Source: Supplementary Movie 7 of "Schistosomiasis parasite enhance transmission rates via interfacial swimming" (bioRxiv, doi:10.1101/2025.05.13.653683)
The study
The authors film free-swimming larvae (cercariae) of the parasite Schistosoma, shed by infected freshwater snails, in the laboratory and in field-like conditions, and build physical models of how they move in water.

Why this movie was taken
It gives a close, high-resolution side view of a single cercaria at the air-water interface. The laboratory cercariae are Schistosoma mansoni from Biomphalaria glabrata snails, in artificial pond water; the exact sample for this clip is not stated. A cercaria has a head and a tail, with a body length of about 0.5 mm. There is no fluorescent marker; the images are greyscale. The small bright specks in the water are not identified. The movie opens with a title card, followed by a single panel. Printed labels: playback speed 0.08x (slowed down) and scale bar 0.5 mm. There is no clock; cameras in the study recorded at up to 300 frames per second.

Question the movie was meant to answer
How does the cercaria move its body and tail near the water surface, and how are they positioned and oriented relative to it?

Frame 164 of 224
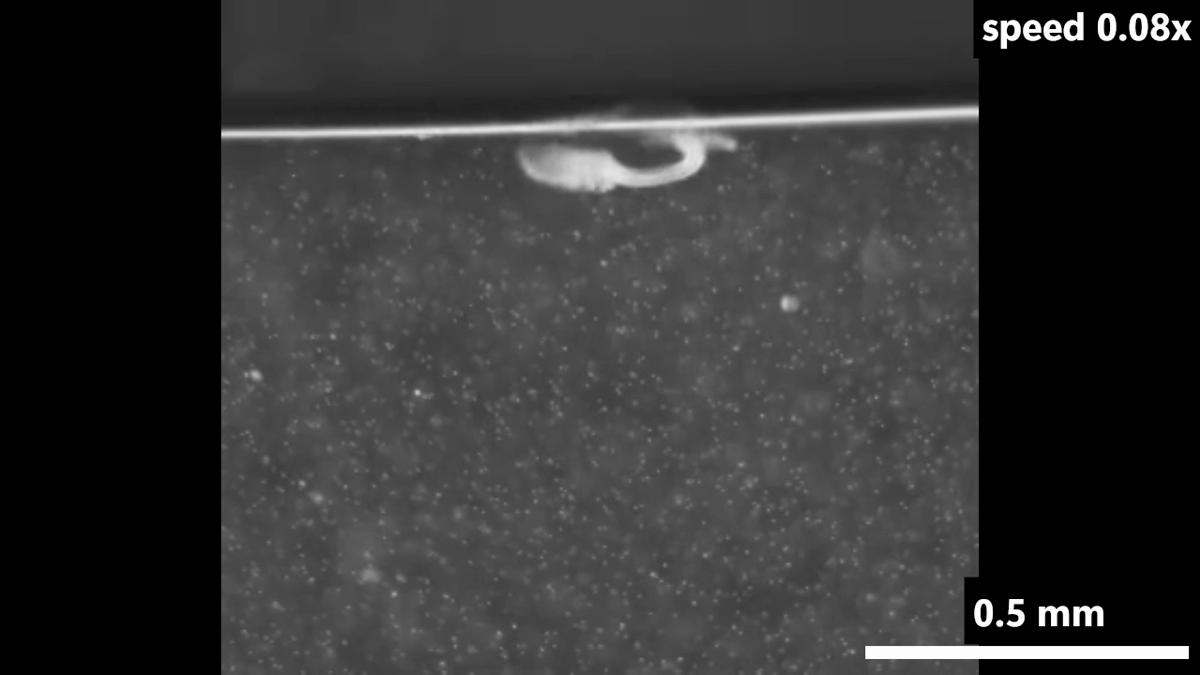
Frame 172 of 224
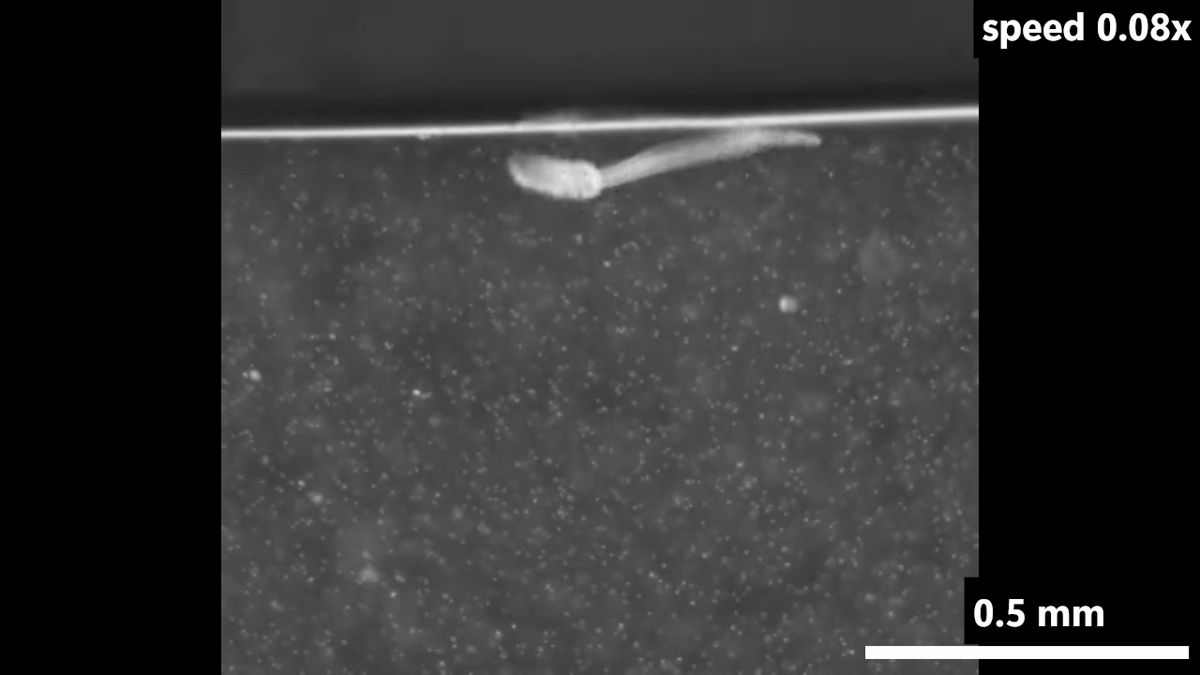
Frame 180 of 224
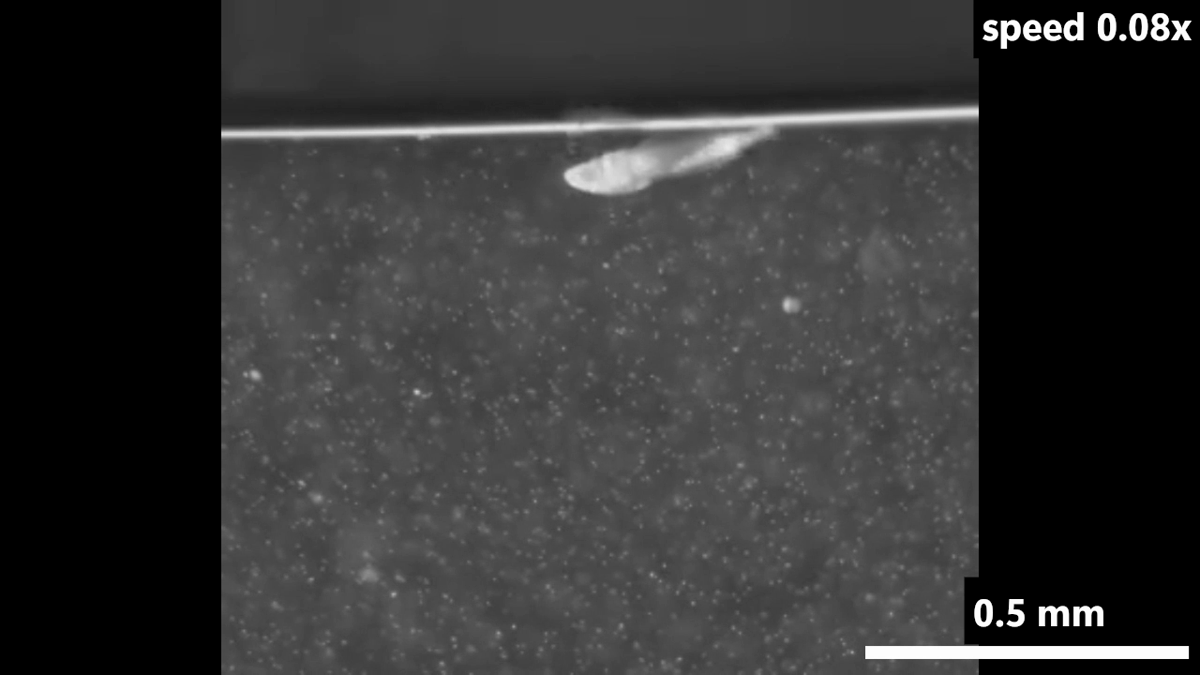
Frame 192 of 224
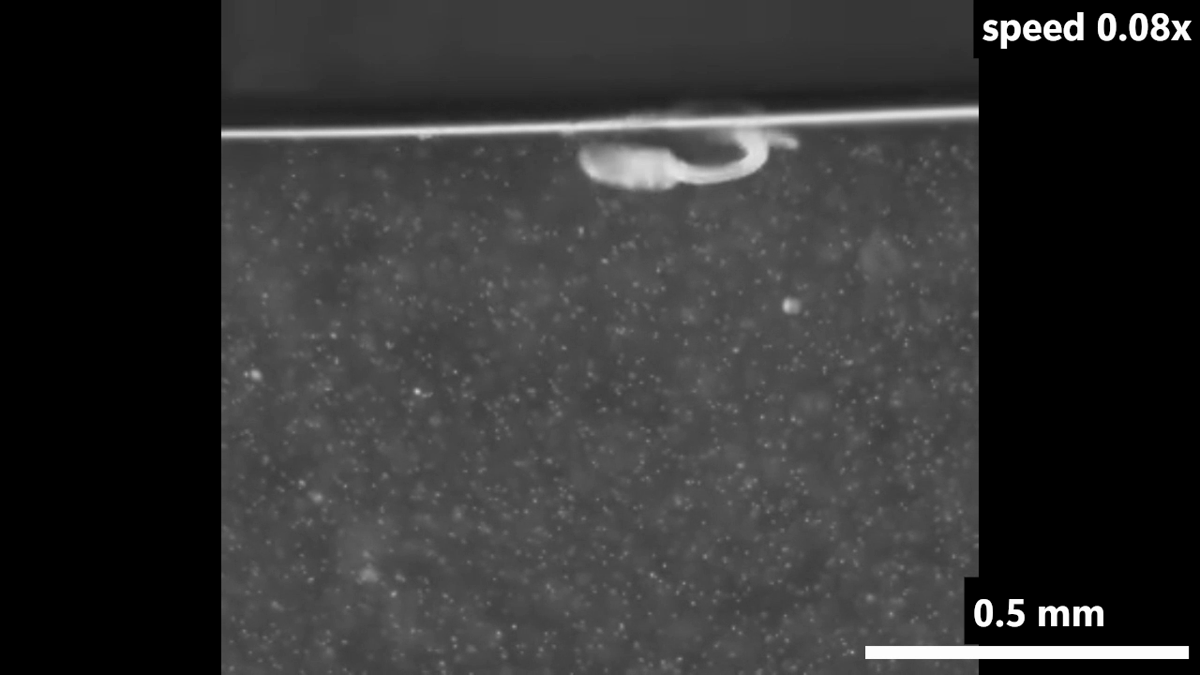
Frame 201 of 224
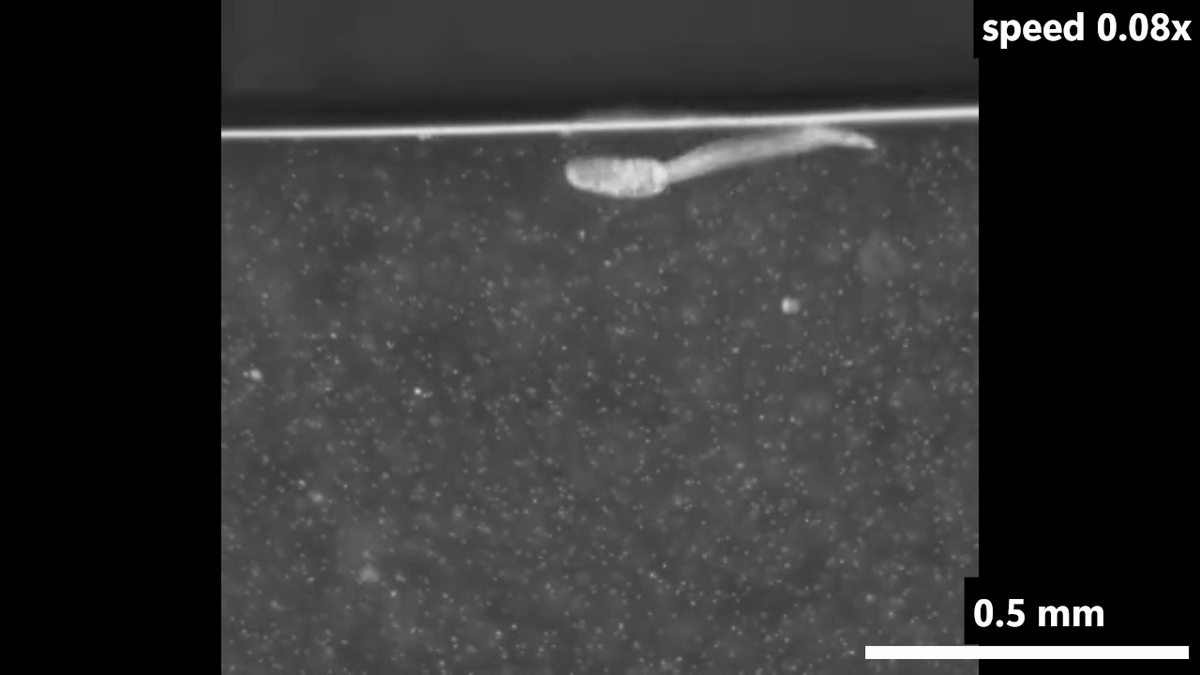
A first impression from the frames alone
The tail tip is nearly stationary while the head is hauled up, then jumps forward: a stepwise drag ratchet at the interface. Seen, by rough reading of the sheets: from 160 to 166 the head's front gains about 0.1 mm while the tailward furca tip shifts only about 0.01 mm. From 204 to 208 the front gains about 0.05 mm while the tail end barely moves. The tip then moves about 0.12 mm forward between 166 and 172. Spread or crosswise furcae coincide with hauling and a narrow taper with reaching. A T posture and tail-first swimming are known for S. mansoni. New here is how little the tip slips beside the surface. Inference: furcal drag could supply the hold, but surface tension or a viscous surface film could strengthen it, and this view cannot separate them.

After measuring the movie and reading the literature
Cercaria tail slips back, pauses, then advances
In one schistosome larva filmed swimming tail-first under the water surface, the tail tip pauses in every half-beat while the head catches up, but it has always slipped backward just before, so the movie does not show it gripping the surface.

What could not be tested comes first: no clip I opened resolves the stroke in bulk water usably, and none has surfactant or trimmed furcae. An attempt on movie 1 gave no clear beat period. Any role for the surface is therefore untested.

A cercaria under the water surface swims tail-first, bending its tail while the forked end, the furcae, swings like the bar of a T. The first reader proposed that the tail tip stays nearly still while the head is hauled up, then jumps forward.

The quoted numbers are real, and water drift does not explain them. In this one animal the silhouette's leading end pauses within 12 um in 10 of 10 half-strokes while the head gains 45-78 um. But in the same 10 of 10 it also retreats, by 53-81 um, and the quoted windows start after that. Split by body length, contraction moves the tail back 61 um and the head forward 83; extension moves the tail forward 107 and the head back 37. The leading edge is also not one fixed body point: it passes between a swinging furca and the stem end.

The top-view clip lets the furcal hinge itself be followed. It slips 55 um while the head gains 78, and advances 98 while the head loses 36. The ratios, 0.70 and 0.36, match the side view's 0.73 and 0.34. The hinge had moved back by the third step in 40 of 41 clean contractions. Seen, then: both ends slip, unequally, and the animal steps forward.

The authors already describe this gait. Fig. 3B plots the stepping and models alternating drag; Fig. 4C-D shows the strokes. Inferred: with their parameters and no surface, the force balance gives slip-to-haul ratios of 0.21 or 0.47, below those observed, so no extra hold is required.

Three things go the other way. Smaller drag changes in that model give 0.5-0.8, so it cannot measure the surface's share. By eye the side-view stem kink slips only about 10-20 um in one haul. And Fig. S7 reports faster surface than vertical swimming, about 40 against 25 um per half-beat; gravity and spiral swimming could account for some of this, but so could the interface.

The stepping is confirmed; a tail held still through the haul is not; a strong surface grip has no support, and a modest surface effect remains open. Reference 23, on the bulk gait, was not found in PMC. The slip figures quantify a described mechanism.

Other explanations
(1) Furcal hold strengthened by surface tension or a viscous film. For: furcae stay close to the surface line; the preprint says tips appear to keep contact; surface swimming is faster than vertical at slightly lower beat frequency (fig. S7D-E). Against: retreat in 10 of 10 side-view half-strokes and 40 of 41 top-view contractions; no excess hold over the published-parameter model; the preprint treats the interface as undeformed and the body as submerged. A strong grip is unlikely; a modest contribution is not excluded, about 15%. (2) Projection artefact. For: the rightmost point is not a fixed body point, and the pause is absent from the hinge track. Against: the hinge track gives the same ratios, so the stepping is real; the pause of any one body point is unproven. (3) Background flow or camera drift: excluded, at most 1.25 px.

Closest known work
Nearest opened: the source preprint itself: same stepping and alternating-drag mechanism; left as new are only the per-phase slip figures for each end. Its ref. 23 (T-swimmer bulk gait, power and recovery strokes) was not found in PMC and is known here only through the preprint, so slip may already be reported there. PMC2632657 (opened): S. mansoni and S. rodhaini cercariae swim tail-first; no stroke kinematics. PMC4890892 (opened): tail electrical activity in other cercariae; no interface kinematics. PMC12749290 (search opening only): drag-based against surface-tension-based rowing in water bugs; different animals.

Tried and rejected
Bulk test: attempted on the high-magnification segment of movie 1. Most tracks showed a leading end with no mean backward slip in contraction, which on its face goes against my reading that bulk slip is as large. I do not use it: no track shows a clear beat period, steps are undersampled, depth and orientation are unknown, and one track was a non-travelling object. Movies 2 and 6 are too coarse. The first segmentation failed on the surface line and was redone. Automatic hinge tracking in the side view was dropped because the hinge is hidden in alternate half-strokes. About 10% of top-view frames were interpolated and every second frame was kept, so peaks are slightly clipped. It is not known whether the side and top clips show different animals.

